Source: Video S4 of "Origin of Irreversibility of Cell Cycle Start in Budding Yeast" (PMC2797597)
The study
The authors use single-cell time-lapse microscopy in a microfluidic chamber, with media switches controlling key regulators, to test how the G1 cyclins Cln1,2, the repressor Whi5 and the transcription factor SBF work together at Start, the commitment to a new division cycle.

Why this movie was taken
It tests cells that keep endogenous CLN1,2 (cln3 bck2 GAL1pr-SIC1-4A MET3pr-CLN2), for comparison with cells lacking CLN1,2. Cells were first blocked in G1 by cyclin deprivation and loaded with undegradable Sic1-4A, which inhibits B-type cyclins. A 15-min pulse of medium without methionine, starting at t = 540 min, switches on exogenous CLN2. Left: phase contrast. Middle (yellow): CLN2pr-Venus-degron, a short-lived reporter of CLN2 promoter activity; the matching figure also shows the bud-neck marker Cdc10-YFP in this channel. Right (green): Whi5-GFP, scored by its nuclear signal. White lines are cell contours. Images every 3 min; printed clock 513 to 780 min. The scale bar length is not stated for this video; the meaning of the bar under the middle panel is not stated.

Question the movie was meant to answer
In cells with CLN1,2, how do Whi5 location and CLN2 promoter activity behave over the hours before and after a brief CLN2 pulse?

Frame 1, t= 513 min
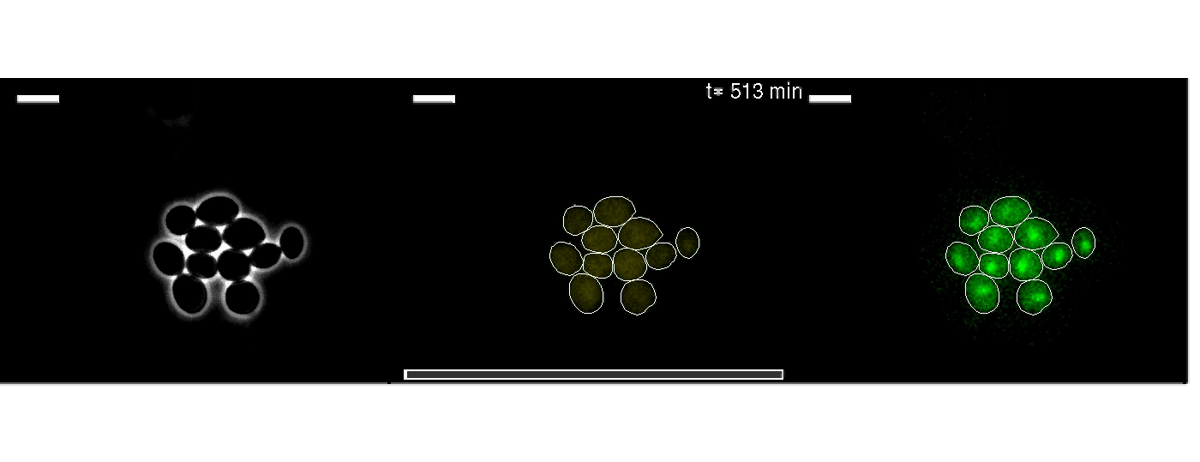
These budding yeast are held before Start, the commitment to a new division cycle, with the CLN1,2 feedback intact but not triggered. Normally Cln3, with a parallel input from Bck2, begins activating SBF. The repressor Whi5 sits on SBF in the nucleus until Cln-Cdk1 phosphorylates it and it is exported. Freed SBF then transcribes CLN1 and CLN2, whose products promote further Whi5 export, closing a positive loop. These cells lack both Cln3 and Bck2, so that loop has no starter, and methionine keeps MET3pr-CLN2 repressed. Sic1-4A inhibits B-type cyclin-Cdk1 but not Cln-Cdk1, which should block DNA replication and remove the Clb activity that normally helps shut SBF off. The coming 15-min CLN2 pulse therefore asks whether the cells' own CLN1,2 can sustain the response once exogenous Cln2 has faded.

At 513 min, 27 min before the pulse, all eleven cells look arrested in G1. Whi5-GFP is concentrated in a nuclear patch in most of them, though less distinctly in some. The CLN2 promoter appears near silent: the middle channel shows only a dim, even signal, probably autofluorescence plus basal Venus. No Cdc10 neck rings or clear buds are visible; the pointed end on one cell could be an old growth site or polarised growth.

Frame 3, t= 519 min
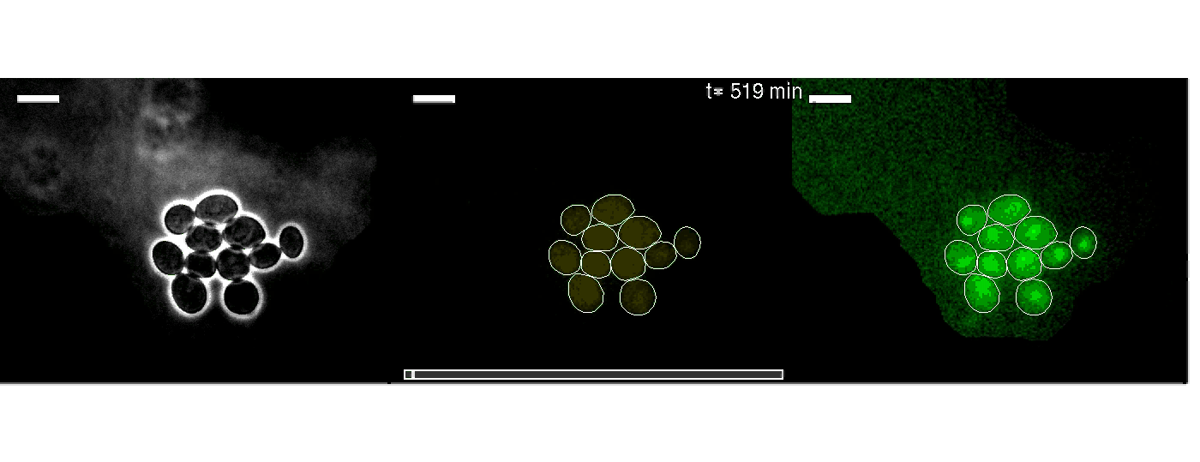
The cells remain held before Start, 21 min ahead of the pulse, though the top cell of the cluster is a doubtful case. Whi5 still forms a nuclear patch in the other ten cells, as expected if too little Cln-Cdk1 is present to phosphorylate it and drive export. The top cell's patch was the faintest at 513 min and is fainter at 516, so some Whi5 may be leaving its nucleus. All patches look coarse at 519 min, but the fluorescence and phase backgrounds changed in that same frame, so a background or display change explains this better than Whi5 export.

The CLN2 promoter also stays near silent: Venus is dim in every cell, and because the reporter is short-lived, this reflects recent promoter activity. So any basal CLN1,2 expression has not visibly ignited the feedback loop over these 6 min. No neck rings or buds have appeared. The pointed end noted earlier now has a rounder outline, so it was probably partly a contouring effect and is weak evidence for polarised growth.

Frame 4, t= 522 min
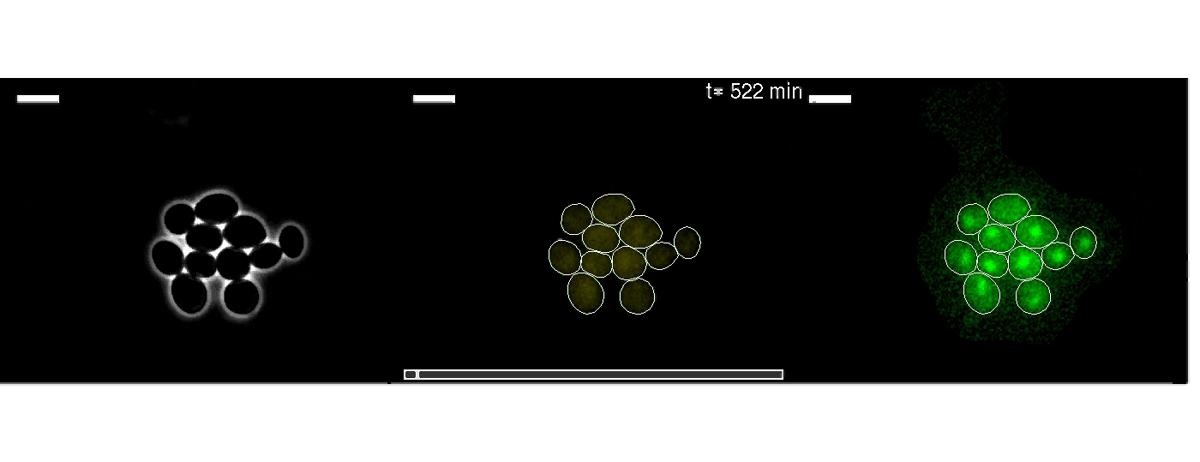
Ten of the cells are still holding before Start, 18 min ahead of the pulse, but the large cell at the top of the cluster is probably leaving the arrest. Its Whi5-GFP now looks nearly even: its nuclear patch was already the weakest at 513 min, and its contrast has roughly halved since. Its neighbours keep crisp patches in the same frame, which makes whole-field focus an unlikely explanation and Whi5 export the likelier one. Its CLN2 promoter has not visibly responded, as could happen if export comes before transcription and reporter maturation.

In the other ten cells Whi5 remains nuclear, and the patches look crisper now that the background has dropped, which supports the view that the coarser patches at 519 min reflected background or display rather than export. Venus stays dim in all eleven, so basal CLN1,2 has not started the feedback loop in the arrested ten. No buds or neck rings have appeared. The loss of internal detail in phase contrast affects every cell at once, so it reflects focus or contrast scaling, not a change in the cells.

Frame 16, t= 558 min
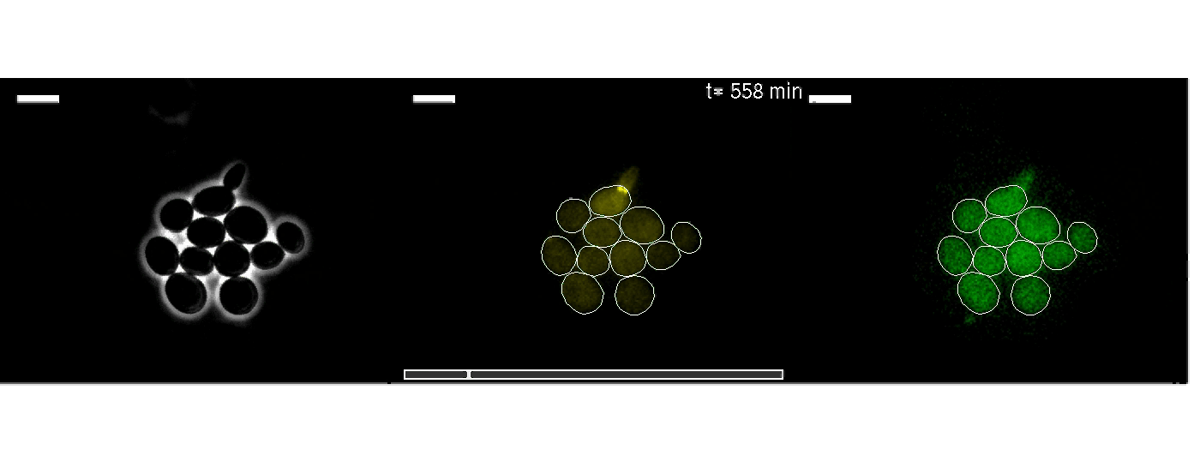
The pulse has driven Whi5 out of the nucleus across the cluster. Nuclear patches persist at 546 min, fade unevenly by 552 and are essentially gone by 558, when Whi5-GFP looks even in all eleven cells. This 12 to 18 min lag after methionine removal fits the time needed to make Cln2 and for Cln2-Cdk1 to phosphorylate Whi5. The medium switched back at 555 min, but exogenous Cln2 probably lingers, so self-sustained export is not yet tested. Most cells show little Venus rise, as expected if transcription and fluorophore maturation lag export.

The top cell started earlier: a Cdc10 neck signal appears by 528 min and a bud by 540, before the pulse could act, and its Whi5 has stayed even since 522. Basal CLN1,2 or leaky MET3pr-CLN2 may have ignited its loop; its Venus has since roughly doubled. Its bud is elongating, consistent with low Clb activity prolonging polarised growth.

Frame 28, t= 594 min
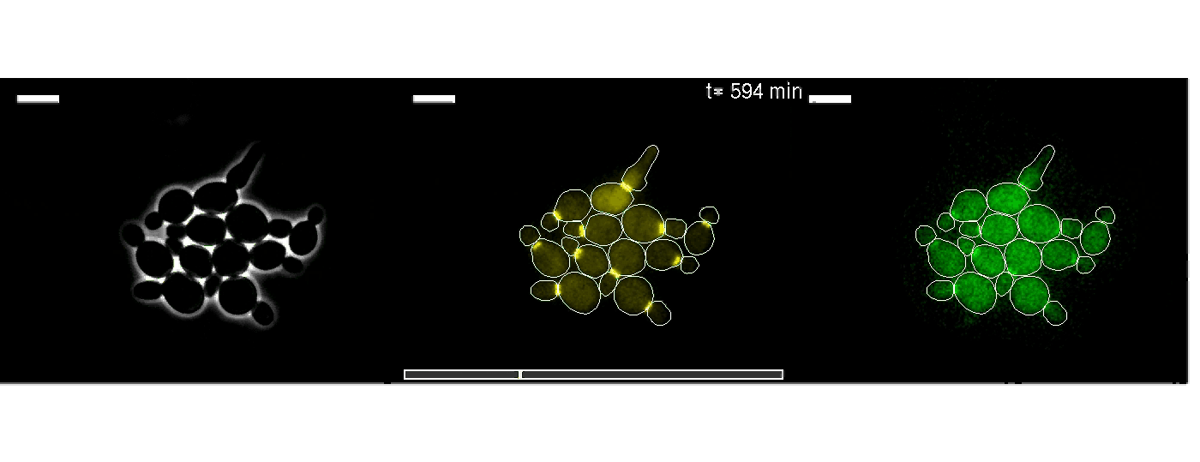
The whole cluster has now carried Start through to budding. Cdc10 first gathers as faint patches at the cortex around 564 min, marks sites in most cells by 570, and the first pulse-triggered bud stands out by 579, so that by 594 all eleven cells have a bud, with Cdc10 at the necks. This order fits Cln-Cdk1 triggering Cdc42 polarity and septin recruitment before outgrowth. Sic1-4A does not block that step because it spares Cln-Cdk1.

Whi5 has stayed out of the nucleus in essentially all cells, 39 min after the medium switched back. Cln2 has a half-life of about 10 min in other work (PMC5221467), so little exogenous Cln2 should remain unless its mRNA outlasts the pulse; endogenous CLN1,2 are probably sustaining export, though slow Whi5 dephosphorylation is not excluded. CLN2 promoter activity is only modestly raised in most mothers, with the early-starting top cell still brightest. Its bud keeps lengthening into a narrow projection, while the younger buds are still short.

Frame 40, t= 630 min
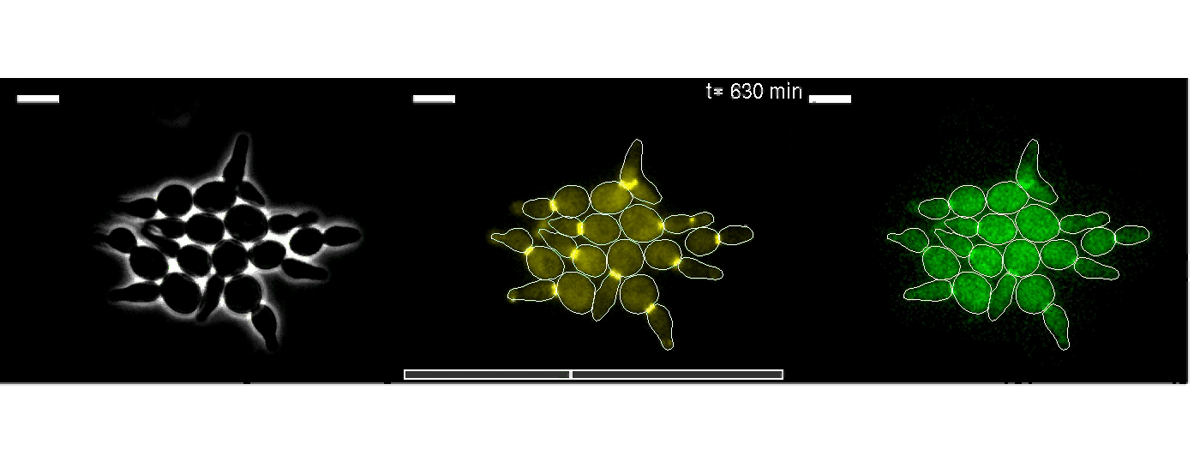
The cells are staying in a post-Start, polarised state instead of returning to the G1 arrest. Whi5-GFP remains even, with no distinct nuclear patches, 75 min after methionine returned. That is long compared with the expected life of pulsed Cln2, so it strengthens the case that endogenous CLN1,2 are maintaining export, with slow dephosphorylation now less likely. Venus has kept climbing, to about twice its pre-pulse level in most mothers, and the brightest now match the early-starting top cell, whose own signal has slipped a little since about 600 min. SBF is therefore probably still active and its output still building.

The buds lengthen steadily into tapered projections, as expected when Sic1-4A blocks the Clb-Cdk1 activity that normally switches growth from the tip to the whole bud. Some then start new growth sites. The top cell produces a second bud beside its first neck by about 606 min, while Cdc10 persists there. By 630, a bud on the right has a narrowed extension with a Cdc10 spot, and a few other bud tips gain Cdc10 signal. Persistent Cln-Cdk1 is probably re-triggering polarity and septin recruitment, as in other Clb-deficient cells, which rebud without dividing.

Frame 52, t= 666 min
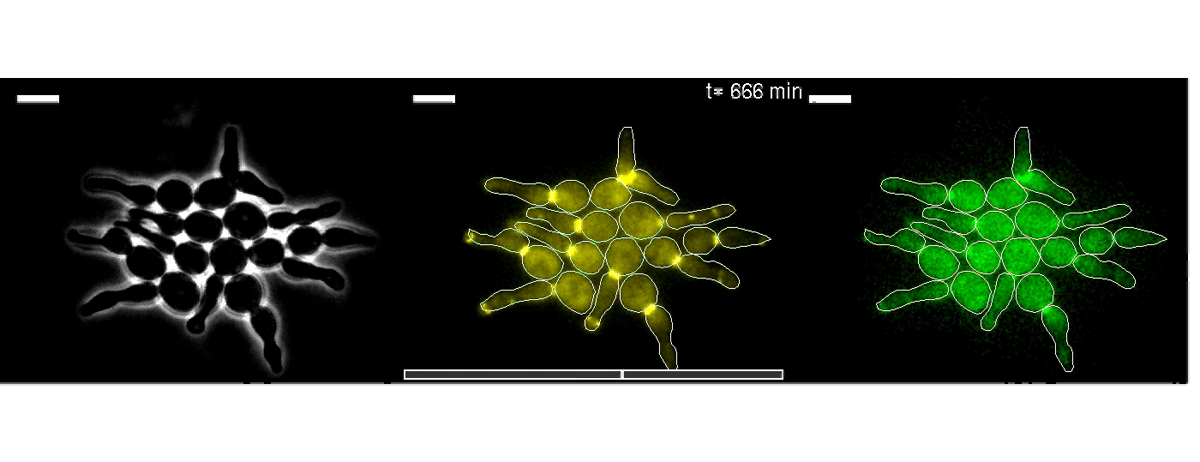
The cells are locked in the post-Start state, with their G1 cyclin loop apparently still running. Whi5-GFP stays even, with no nuclear patch returning 111 min after methionine came back. Venus has strengthened in most mothers instead of fading. Because the reporter is short-lived, this points to continuing CLN2 promoter activity, most simply through endogenous CLN1,2 keeping Whi5 off SBF while Sic1-4A prevents Clb-Cdk1 from shutting SBF down. The overall rise in the GFP channel is weaker evidence for more Whi5, since Cdc10-YFP necks also show there, suggesting bleed-through.

Polarised growth continues, and the projections lengthen further. Cdc10 builds up at several bud tips, most clearly from about 660 min, and by 666 one lower bud carries a small rounded knob with Cdc10 beside it, probably a new growth site. The original necks keep their Cdc10, with no sign of division, so rebudding is spreading from the early examples to more cells.

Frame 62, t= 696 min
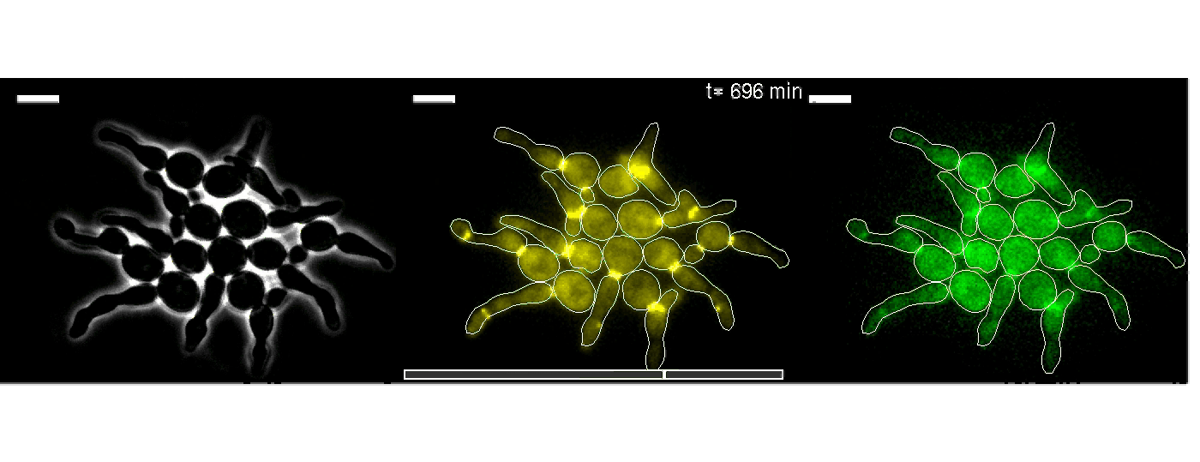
The cells are launching a wider round of new growth without passing back through a G1-like state. Some buds arise beside old necks: one on the lowest mother-bud pair and one on the mother just below the upper-left one, both by about 687 min. Others arise away from them: the far-right mother makes a small rounded bud on the side facing away from its first neck by 687, and the upper-left mother makes one clear of its neck by 696. An old neck therefore neither fixes nor excludes the next site. The early-starting top cell sends out a third projection from about 690, and one long bud on the upper right a side branch beside its Cdc10 spot. At several other tips, Cdc10 that marked the end at 666 min now lies behind freshly extended growth, confirming these as rebudding sites.

Whi5-GFP shows no lasting nuclear patch 141 min after methionine returned; a brief brightening in the upper-left mother lies near its forming bud site and soon fades. Venus remains raised in most mothers, so SBF is probably still active. Rebudding therefore does not require visible Whi5 re-entry. Sustained Cln-Cdk1 probably permits each new polarity site; the timing may come from a separate oscillation, as proposed for other Clb-deficient cells, or from local competition for Cdc42 and septins. The original necks largely retain Cdc10, with no evident division.

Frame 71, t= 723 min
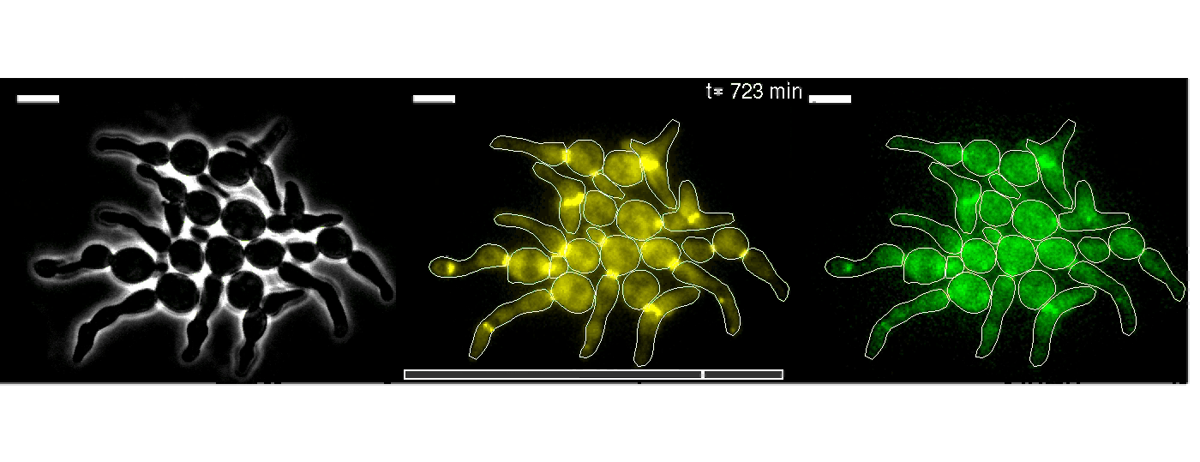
The cells are now turning the growth sites they have chosen into projections, while starting further sites on mothers that are already budded. The second bud on the lowest pair lengthens from a stub into a finger, the small upper-left bud stretches, and the side branch on the right-hand bud becomes a distinct arm. Each new outgrowth is elongating, as expected if Clb-Cdk1 is still inhibited.

The choice of sites away from old necks continues. The leftmost mother gathers Cdc10 on the side opposite its bud by about 711 min, and a small bud seems to follow by 717 to 723; another small bud appears near the cluster's centre. The leftmost mother keeps Cdc10 at its first neck, so that ring does not prevent a second septin site.

Whi5-GFP shows no nuclear patch 168 min after methionine returned, and Venus remains raised without a clear further climb. SBF is therefore probably still active, with endogenous CLN1,2 the likeliest support.

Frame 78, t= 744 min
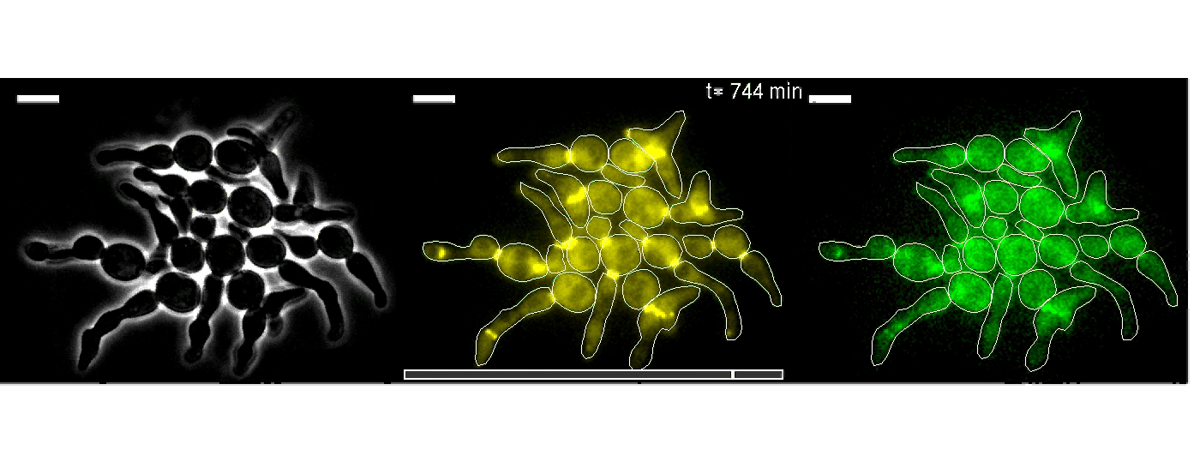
The cells keep adding growth sites without leaving the post-Start state. The small bud near the cluster's centre swells steadily, and the leftmost mother's second bud persists beside strong Cdc10 but enlarges only slightly. A bulge appears by about 738 min on the flank of the lowest pair's long bud, near its Cdc10. Another small bud is visible from about 738 in the gap between the large central mother and its right-hand neighbour, and is outlined at 744; a Cdc10 spot on the neighbour beside it suggests that cell is its mother. The newest buds look rounder than the earlier projections, but they are young and crowded, so this is weak evidence for Clb-Cdk1 escaping Sic1-4A.

Whi5-GFP still forms no convincing nuclear patch 189 min after methionine returned. The bright edge in the leftmost mother coincides with Cdc10 at its second neck, so bleed-through explains it better than Whi5 re-entry. Venus holds near its raised level, so SBF probably remains active, consistent with CLN1,2 production and loss having reached a rough balance.

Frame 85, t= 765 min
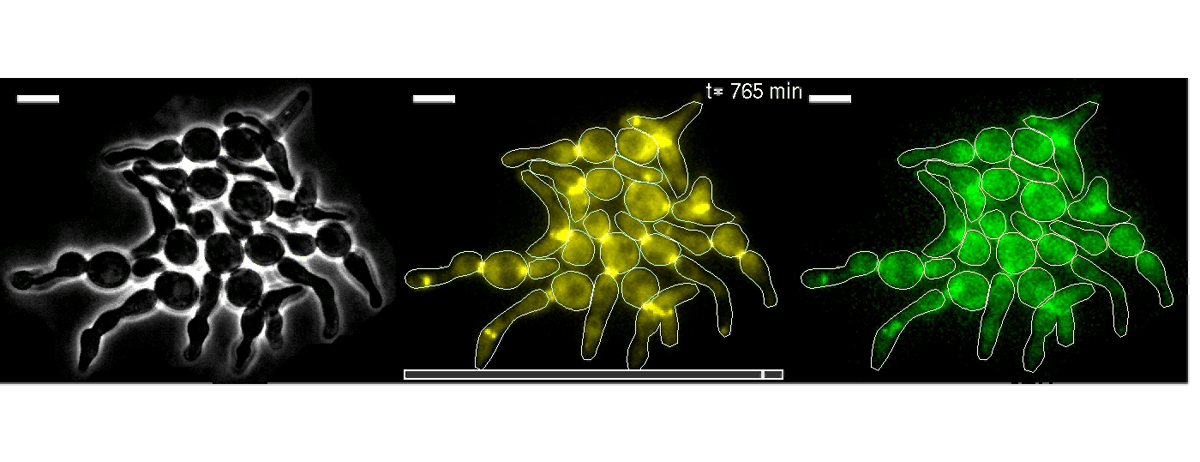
The cells are still rebudding, but one of them is probably starting to take Whi5 back into its nucleus. In the large mother next to the leftmost one, a compact Whi5-GFP patch has strengthened since about 750 min and is clear by 765, 210 min after methionine returned. The patch lies just inside its bud neck but spreads well beyond the Cdc10 there, and the CLN2 reporter channel shows no matching patch, so bleed-through doesn't explain it. Venus in that mother has dropped by nearly a fifth since 744, as expected if Whi5 is repressing SBF again, though a growing vacuole could contribute. Falling Cln-Cdk1 or rising phosphatase activity could cause this; the movie reports neither. The other mothers show no such patch, and their Venus remains raised, so endogenous CLN1,2 probably still sustain SBF activity in most of the cluster.

The new buds behave like the earlier polarised ones. The leftmost mother's second bud stretches from a stub into a finger by about 759 min, as its broad Cdc10 patch tightens into a neck band and the mother is displaced outward, probably by this growth. The bulge on the lowest pair's long bud becomes a distinct arm. These elongations weaken the earlier hint, from rounder young buds, that Clb-Cdk1 was escaping Sic1-4A. The early-starting cell's third projection grows a small knob beyond its Cdc10 spot by about 759, a central-left pair sprouts another outgrowth beside its Cdc10-marked neck, and Cdc10 appears near the ends of two other buds. The original necks remain, without evident division.

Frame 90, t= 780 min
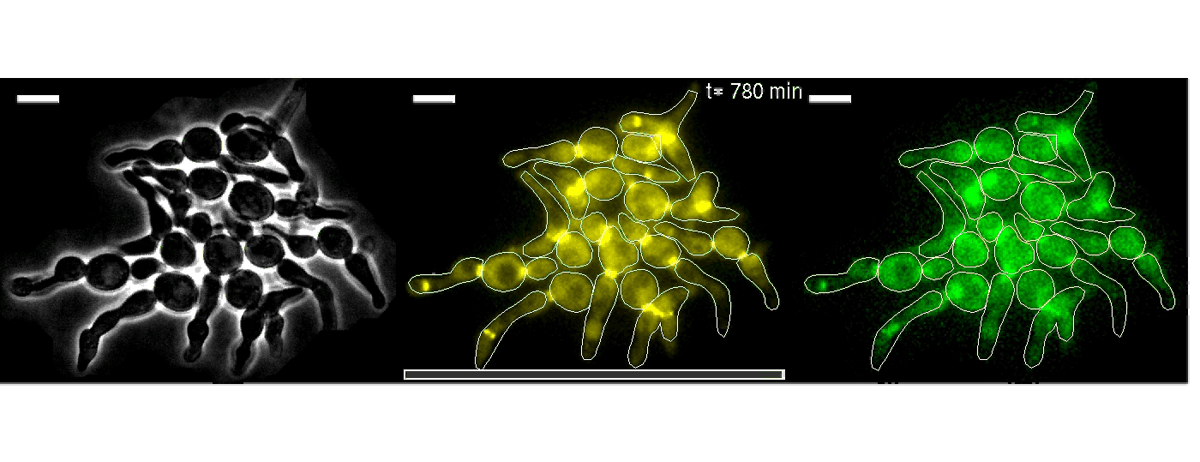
The cells end the movie still rebudding, but Whi5 exclusion is no longer complete. A compact Whi5-GFP patch appears in a second mother, the one just below the upper-left mother, between about 765 and 771 min, and persists to 780. It forms within a few minutes, while the Venus/Cdc10 signal in the same place barely changes, so Whi5 re-entry explains it better than bleed-through. Its later bud also holds a bright region beside Cdc10, which bleed-through could explain. The earlier patch, in the large mother next to the leftmost one, remains, and Venus there is now about a quarter below its 744 min level; in the second mother Venus has not yet fallen. The other mothers show no convincing patch 225 min after methionine returned, and their Venus remains well above its pre-pulse level.

The small bud seen at 744 among the central mothers is still present and larger. Elsewhere, projections change little over these 15 min, and Cdc10 stays at old necks and bud-tip sites without evident division.

A 15-min pulse has therefore been followed by more than three hours of Whi5 exclusion and CLN2 promoter activity in most cells, as expected if endogenous CLN1,2 keep Whi5 off SBF while Clb-Cdk1 cannot shut SBF down. The state is durable but apparently not permanent in every cell. Proof that CLN1,2 maintain it needs the comparison with cells lacking them, because blocked mitotic exit could also help keep Whi5 out.

